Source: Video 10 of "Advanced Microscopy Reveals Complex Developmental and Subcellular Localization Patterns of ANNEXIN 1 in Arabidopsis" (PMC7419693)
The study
The authors use several kinds of live fluorescence microscopy, plus immunolabelling of fixed roots, to ask where annexin 1 (ANN1), a calcium-dependent phospholipid-binding protein, is found in the organs, tissues and cells of Arabidopsis thaliana seedlings.

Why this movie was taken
It follows the protein in a living epidermal cell of a leaf petiole during cell division, as a counterpart to light-sheet movies of dividing root cells. The plants are 4 to 5 days old and stably express ANN1 fused to GFP under the native ANN1 promoter (proANN1::ANN1:GFP). Green is ANN1-GFP, the only marker; no separate label marks microtubules, membranes, cell walls or DNA. Single panel, spinning disk microscope, one image every 60 s for 60 min; the printed number runs from 0 to 60, which fits minutes although no unit is printed. Scale bar 10 µm. Whether each frame is a single plane or a projection is not stated.

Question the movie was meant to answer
Where is ANN1-GFP in the cell as it divides, and does its distribution change over time?

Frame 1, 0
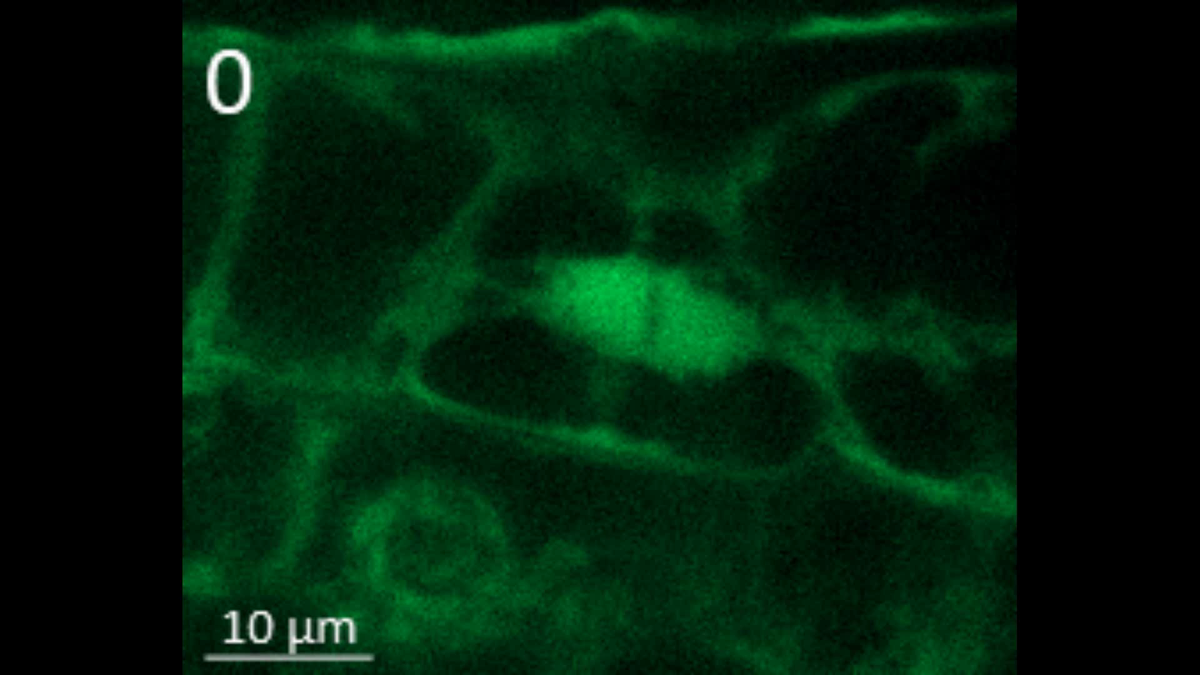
Annexin 1 is a soluble protein that binds negatively charged phospholipids when calcium rises, so it can move between cytosol and membranes. In these petiole epidermal cells, ANN1-GFP outlines the thin cytoplasm pressed between wall and vacuole, while the vacuoles exclude it. A vacuolate plant cell divides by suspending its nucleus on cytoplasmic strands, building a spindle to separate the chromosomes, then assembling a phragmoplast, an array of microtubules, actin and vesicles that lays down a cell plate out to the parental wall. The movie asks whether annexin follows these structures.

The central cell already appears to be in division. ANN1-GFP is concentrated in a tapered body about 12 µm long, suspended between vacuoles and crossed by a narrow dark band perpendicular to its long axis. The band is probably a metaphase plate, with chromosomes excluding annexin from the middle of the spindle. An early phragmoplast with a dark midzone is the alternative, although no dark chromatin masses are evident at the ends. Strands above and below meet the body near this plane, as expected of cytoplasm linking it to the cortex.

Without a microtubule or DNA label, enrichment cannot show binding to the spindle; annexin may simply fill organelle-poor cytoplasm there. Splitting of the band would favour metaphase; outward expansion would favour a phragmoplast.

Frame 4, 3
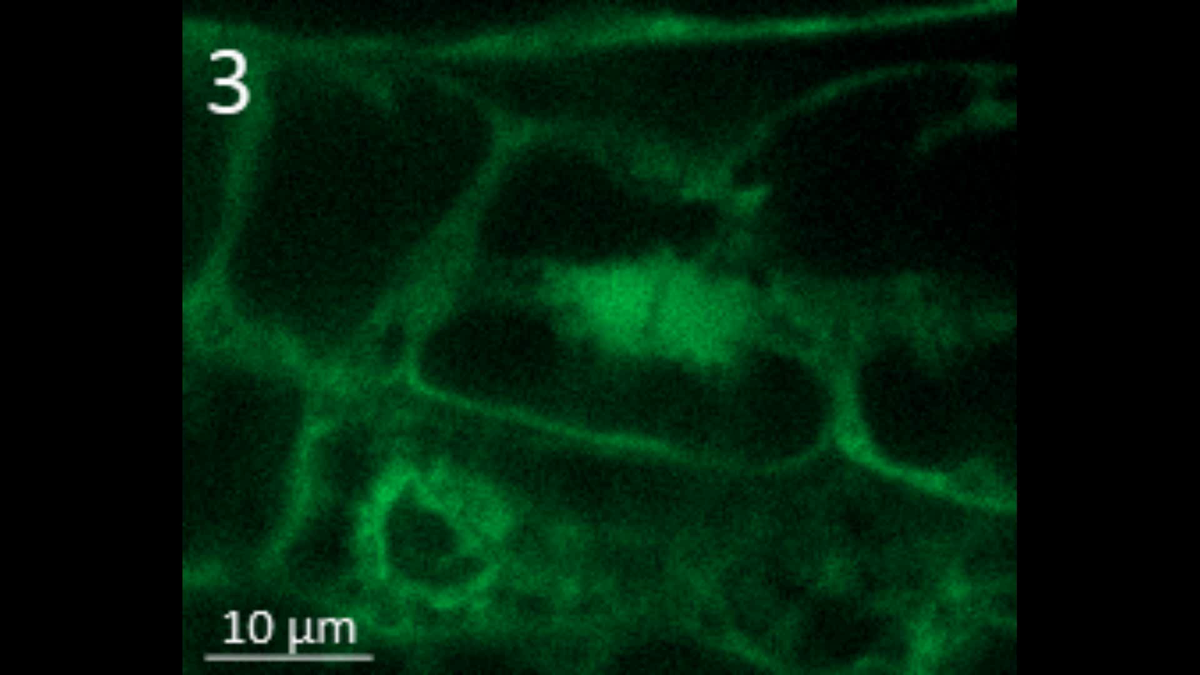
The dividing cell has not moved to a clearly new stage: annexin 1 stays concentrated in two lobes either side of one dark band, and the body neither lengthens nor spreads toward the side walls. A metaphase cell can wait several minutes while its kinetochores attach, so a band that does not split fits a metaphase plate. The band is straight and only about 1 µm thick, which is narrow but plausible for Arabidopsis's small chromosomes seen edge-on. A young phragmoplast with an annexin-poor midzone would also give a thin line, but there are no annexin-poor chromosome masses on either side of it, so metaphase remains the better reading.

The body's edge becomes ragged, with short projections into the surrounding cytoplasm, perhaps because microtubules or fine strands at its flanks are rearranging. The strands that bridged the vacuoles are lost from view by clock 2. However, a bright ring of cytoplasm in the tissue beneath, probably surrounding a nucleus, sharpens abruptly at clock 1, indicating a focus shift. Neither strand loss nor the slight dimming of ANN1-GFP can therefore be read as disassembly or protein release.

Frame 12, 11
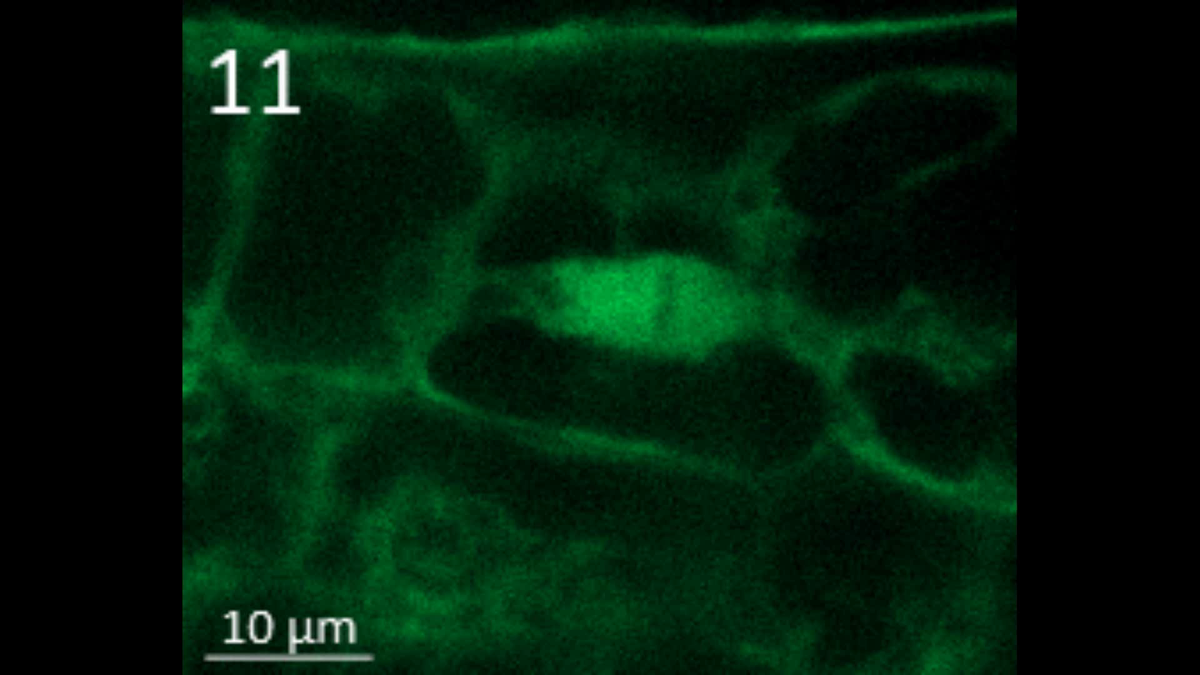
The dividing cell seems to be holding in metaphase. Over eight more minutes annexin 1 stays in a body about 13 µm long, crossed by a single narrow dark band that neither splits nor extends toward the side walls. A working phragmoplast would normally be expected to widen measurably in this time, with re-forming daughter nuclei near its faces, and I see neither. The band is probably a compact plate of small chromosomes seen edge-on, with annexin filling both half-spindles while kinetochores attach and tension is checked. A stalled early phragmoplast is a less likely alternative.

ANN1-GFP remains concentrated in the body rather than moving visibly to the cortex. By clock 11 a fine strand links it across the vacuole to the periphery, near the band; because the ring of cytoplasm in the tissue beneath blurs at the same time, this may be a focus change rather than new growth.

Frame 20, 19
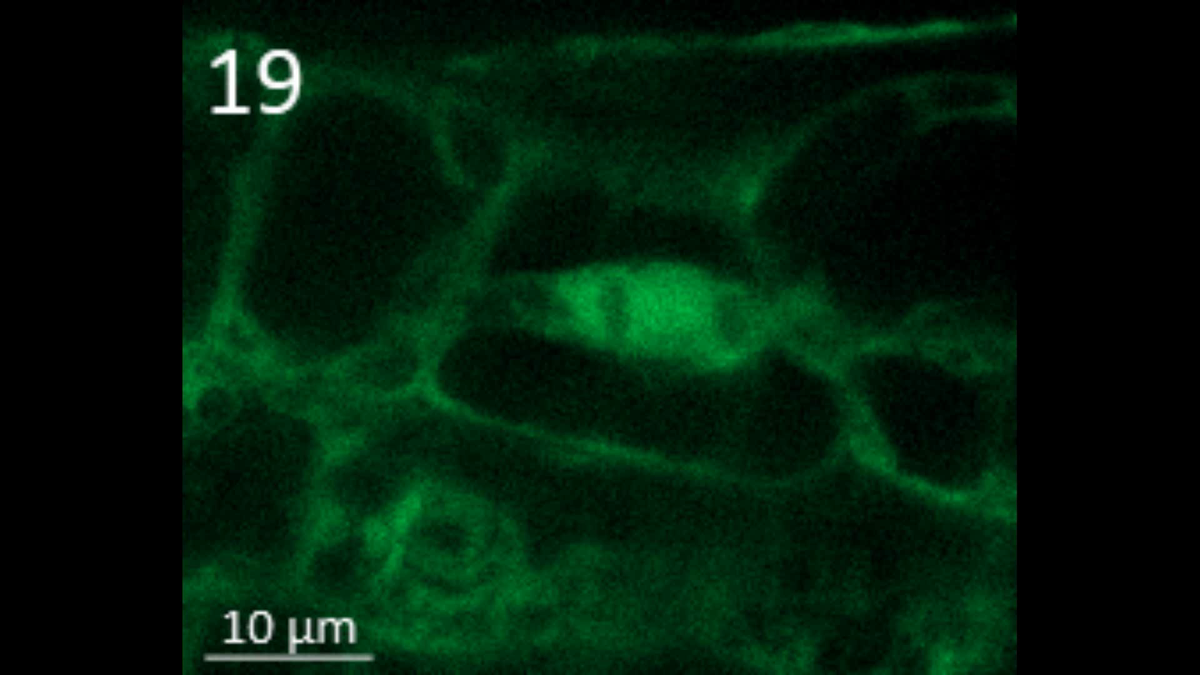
The cell passes from metaphase into anaphase at about clock 13-14, when its sister chromosomes separate and begin moving toward opposite poles. The single annexin-poor band is still sharp at clock 12, blurs at 13, and at 14 gives way to a thin band displaced toward the left pole with a faint partner opposite it. At 15 two separate bands lie about 4 µm apart; they are about 5 µm apart at 16 and 7 µm apart at 19. The sets therefore move apart fastest in the first two or three minutes, then slow. The body stays about 13 µm long. If its ends mark the poles, most separation comes from kinetochore fibres shortening rather than from the spindle lengthening.

Annexin 1 now fills the zone between the two chromosome sets, more strongly than it fills the pole regions, especially the right one. This is where overlapping microtubules remain and vesicles will probably gather for the phragmoplast, but annexin could simply occupy the cytoplasm left as chromosomes depart. No dark midline or cell plate is evident yet.

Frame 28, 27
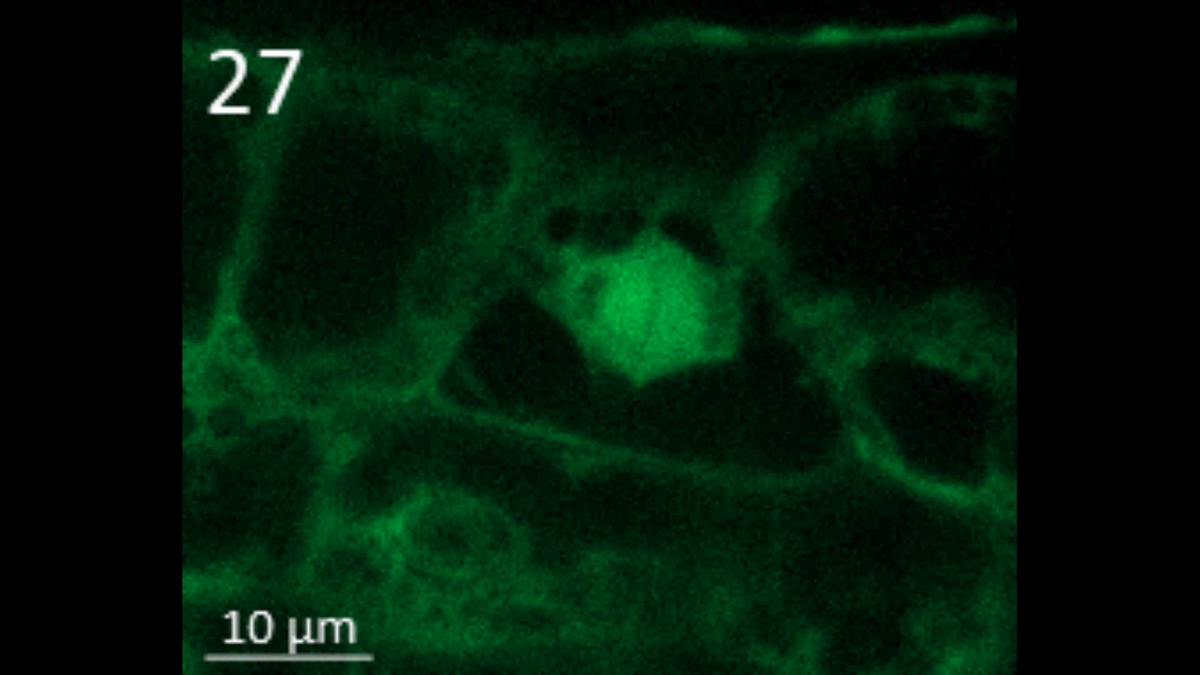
The cell has moved from anaphase into telophase and begun cytokinesis: a phragmoplast probably now occupies the space between the separated chromosome sets. Those sets stay about 7-7.5 µm apart, while the annexin-rich zone between them widens along the future division plane from roughly 6-7 to 9 µm, mostly after clock 22. A thin annexin-poor midline is faint at 22, clear from 24 onward, and runs parallel to the chromosome bands midway between them. This is probably the young cell plate or the midzone where vesicles fuse.

ANN1-GFP is strongest in the two halves flanking that line, where phragmoplast microtubules and vesicles would lie. It may associate with them or simply fill organelle-poor cytoplasm, but it does not visibly concentrate on the plate itself. The body draws out to points near the midline plane, suggesting cytoplasmic strands guiding the plate, which has not reached the walls. Meanwhile the cytoplasm withdraws from the old spindle poles: by 24-27 vacuole opens between the right chromosome set and the side cortex, and the body shortens along the spindle axis from about 13 to 12 µm. The right chromosome band becomes less distinct by 27 while the left stays clear, so a tilt or focus change is likelier than decondensation.

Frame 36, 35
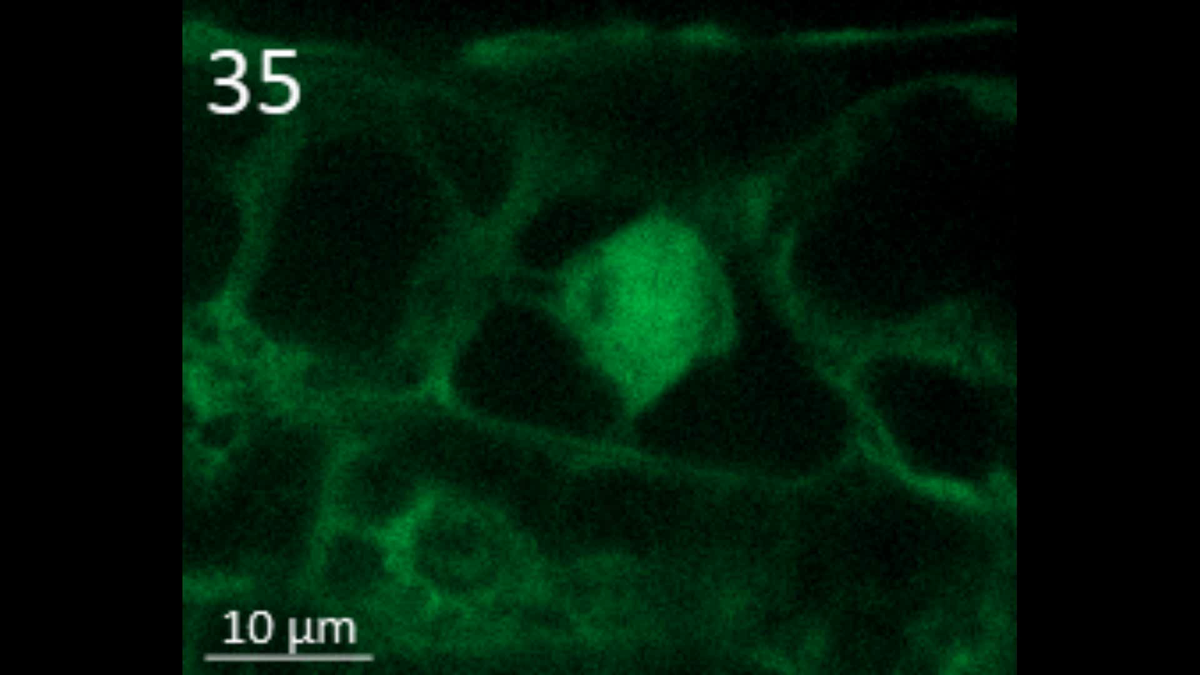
The cell is continuing cytokinesis, with the phragmoplast region growing outward in the plane where the new wall should form. The annexin-rich zone lengthens gradually from about 9 to 12 µm, extending at both ends, while the chromosome bands stay about 7 µm apart. This is therefore lateral growth rather than further chromosome separation. Its inner tip points into the vacuole, and by 34 a fine strand joins it to the cortical cytoplasm. Such a strand would give microtubules, actin and vesicles a path to the parental wall, although focus could affect when it appears. Plate attachment is not visible.

ANN1-GFP still fills the zone's centre. In many plant cells, phragmoplast microtubules clear from the middle as the array becomes a ring, so this one may still be disc-shaped, or annexin may mark the cytoplasm rather than microtubules. The midline is now faint and intermittent, so a continuous plate cannot be confirmed. Annexin-poor areas beside the zone persist, probably the daughter chromatin, but no clear nuclear outlines have formed.

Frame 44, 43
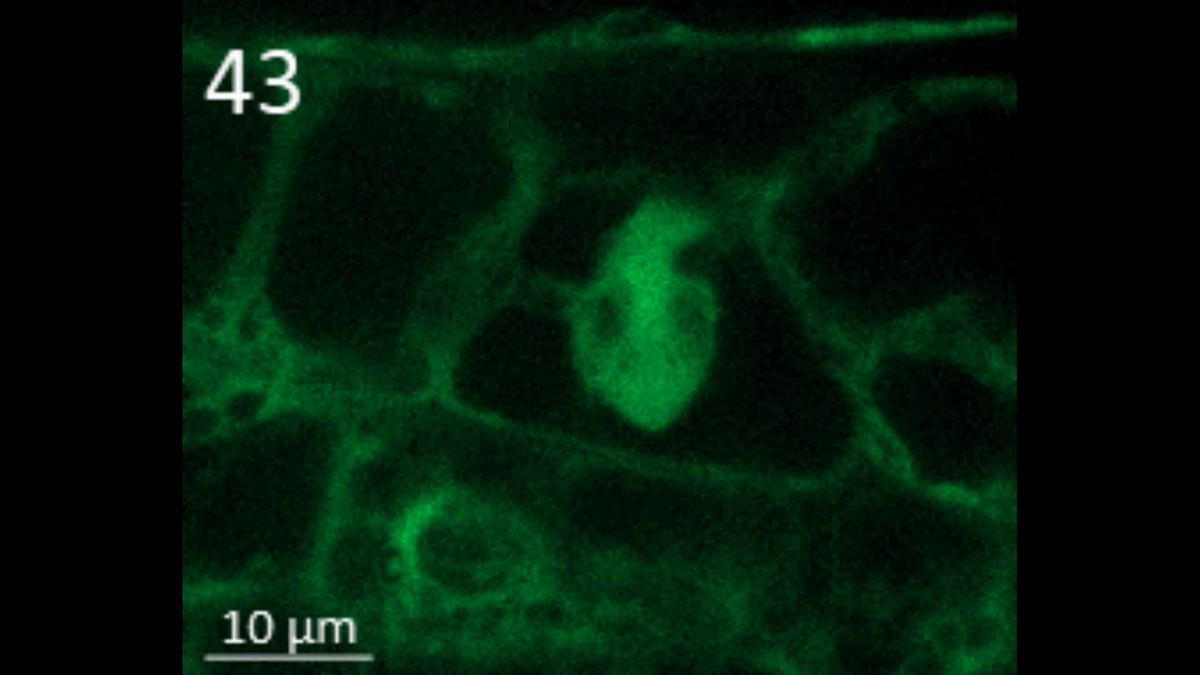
The cell is reassembling its daughter nuclei while cytokinesis continues. Rounded annexin-poor compartments replace the earlier chromosome bands, the left clear by 38 and the right by 42, each edged by a thin rim of annexin-containing cytoplasm. Their centres now lie about 5 µm apart rather than 7, suggesting that the nuclei are settling toward the division plane, as is common in plant telophase, although the focal plane may also have changed. Nuclear ANN1-GFP remains low; whether a closed envelope now excludes it cannot be told without an envelope marker.

Annexin 1 is strongest in a narrow band, roughly 3 µm wide, between the nuclei, continuing into an outward lobe that the vacuole indents from 40 onward. The whole body lengthens only from about 12 to 13-14 µm, so phragmoplast expansion appears slow. Its inner end broadens and loses its visible strand to the cortex by 38, without reaching the wall. No plate line is visible, and annexin persisting centrally still argues against a cleared ring, or for a cytoplasmic pool.

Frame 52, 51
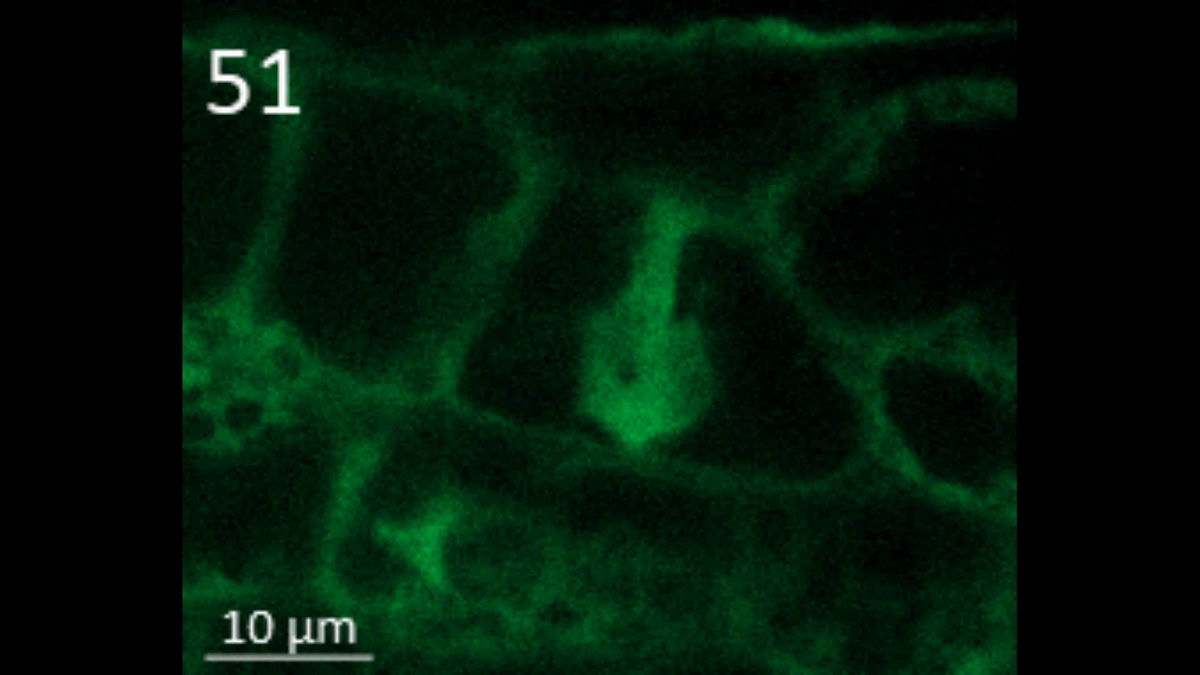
The phragmoplast region is now bridging the cell, so cytokinesis appears close to its final stage, when the plate meets the parental wall. Annexin-containing cytoplasm lengthens only from about 14 to 15-16 µm, but this brings its inner end to the cortex: a fine strand reaches the inner wall by 46-47, then the tip itself touches the cortical layer by 50-51. Meanwhile the outer lobe thins from about 4-5 to 2.5-3.5 µm as vacuole closes in on both sides, and its end becomes continuous with the outer cortical cytoplasm. This stalk probably encloses new plate where the phragmoplast has finished, but no plate line proves fusion with either wall.

The two probable nuclei no longer sit level. The right one, with the cytoplasm around it, shifts about 2-3 µm toward the inner wall along the new plane, while the left one stays nearly in place until it loses contrast. Their annexin-poor interiors fill in abruptly at 48, in the same minute as the cytoplasmic ring in the tissue beneath blurs. A focus shift is therefore the simplest explanation, and nuclear entry of ANN1-GFP cannot be claimed. The small hole persisting from 44 is probably a vacuole or other organelle. Annexin still fills the midplane without a sharp plate signal.

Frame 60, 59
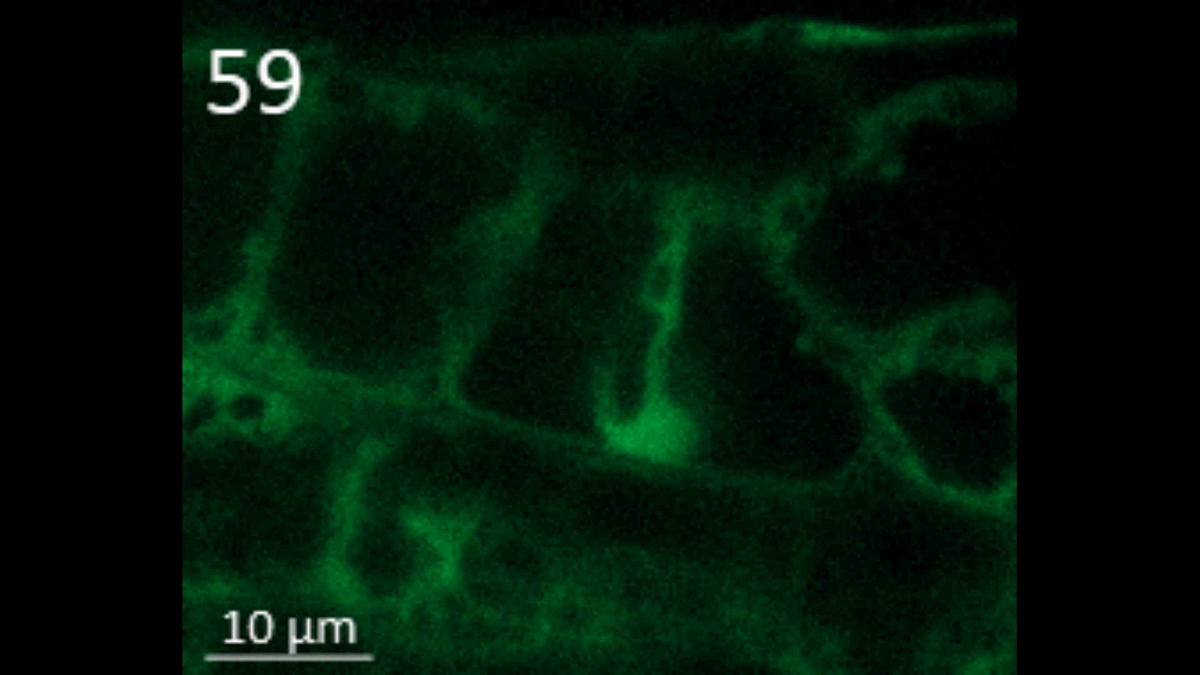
The cell is finishing cytokinesis, and the two daughters are now parted along most of the division plane. The broad annexin-rich stalk thins gradually from about 3 to 1.5-2 µm, much like the cytoplasm lining older walls. It probably consists of two cortical layers on either side of a new cell plate, too close together to resolve. The phragmoplast has probably disassembled here as the vacuoles expand against the partition.

On the left, the cytoplasm holding the probable nucleus dims abruptly at 52, so the nucleus has probably moved out of the plane. The small hole noted earlier enlarges beside it and opens into the left daughter's vacuole by 55-56, so it was probably vacuolar. A second annexin-poor compartment appears within the partition by 55, perhaps another small vacuole or an organelle.

ANN1-GFP remains strongest in a shrinking cap, about 5-6 µm wide, against the inner wall. This could be the last phragmoplast completing attachment there, or simply residual dense cytoplasm. The rounded, moderately fluorescent region on the right, probably a daughter nucleus, continues toward the inner wall until 57, then fades; it too may have moved out of focus. Annexin draws back with the cytoplasm, without a distinct plate signal.

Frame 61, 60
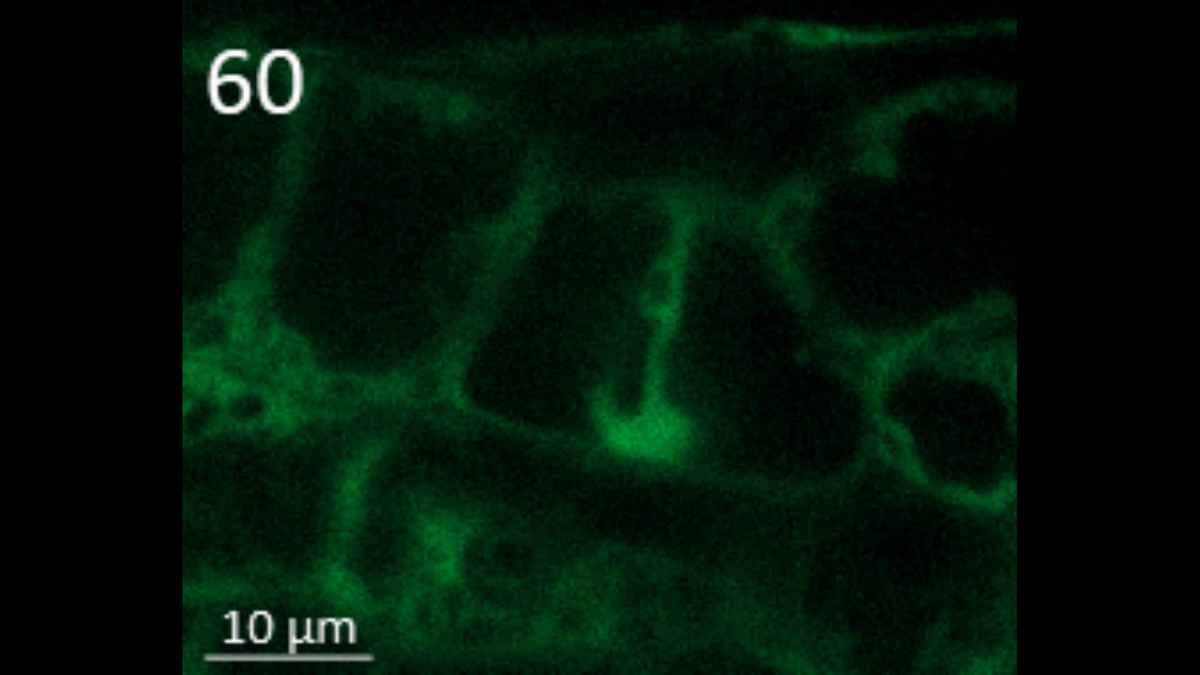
The dividing cell does not visibly change stage in this last minute. The thin annexin-containing partition still spans it from outer to inner wall, the small annexin-poor compartment persists within it, and the dense cap stays about 5-6 µm wide against the inner wall. A short cytoplasmic arm rising from the cap into the left daughter looks slightly shorter, but this is within the range of focus change or cytoplasmic movement. Cytoplasm in neighbouring cells also shifts slightly, with no directed trend.

The persistent cap means completion at the inner wall cannot be confirmed: it may hold the last phragmoplast, or just dense cytoplasm, perhaps beside a daughter nucleus.

Over the hour, ANN1-GFP followed the spindle region, then the zone between the chromosomes, the phragmoplast region and finally cytoplasm lining the partition. Whether it binds microtubules or membranes there, or simply occupies dense cytoplasm, would need co-labelling and a free-GFP control.

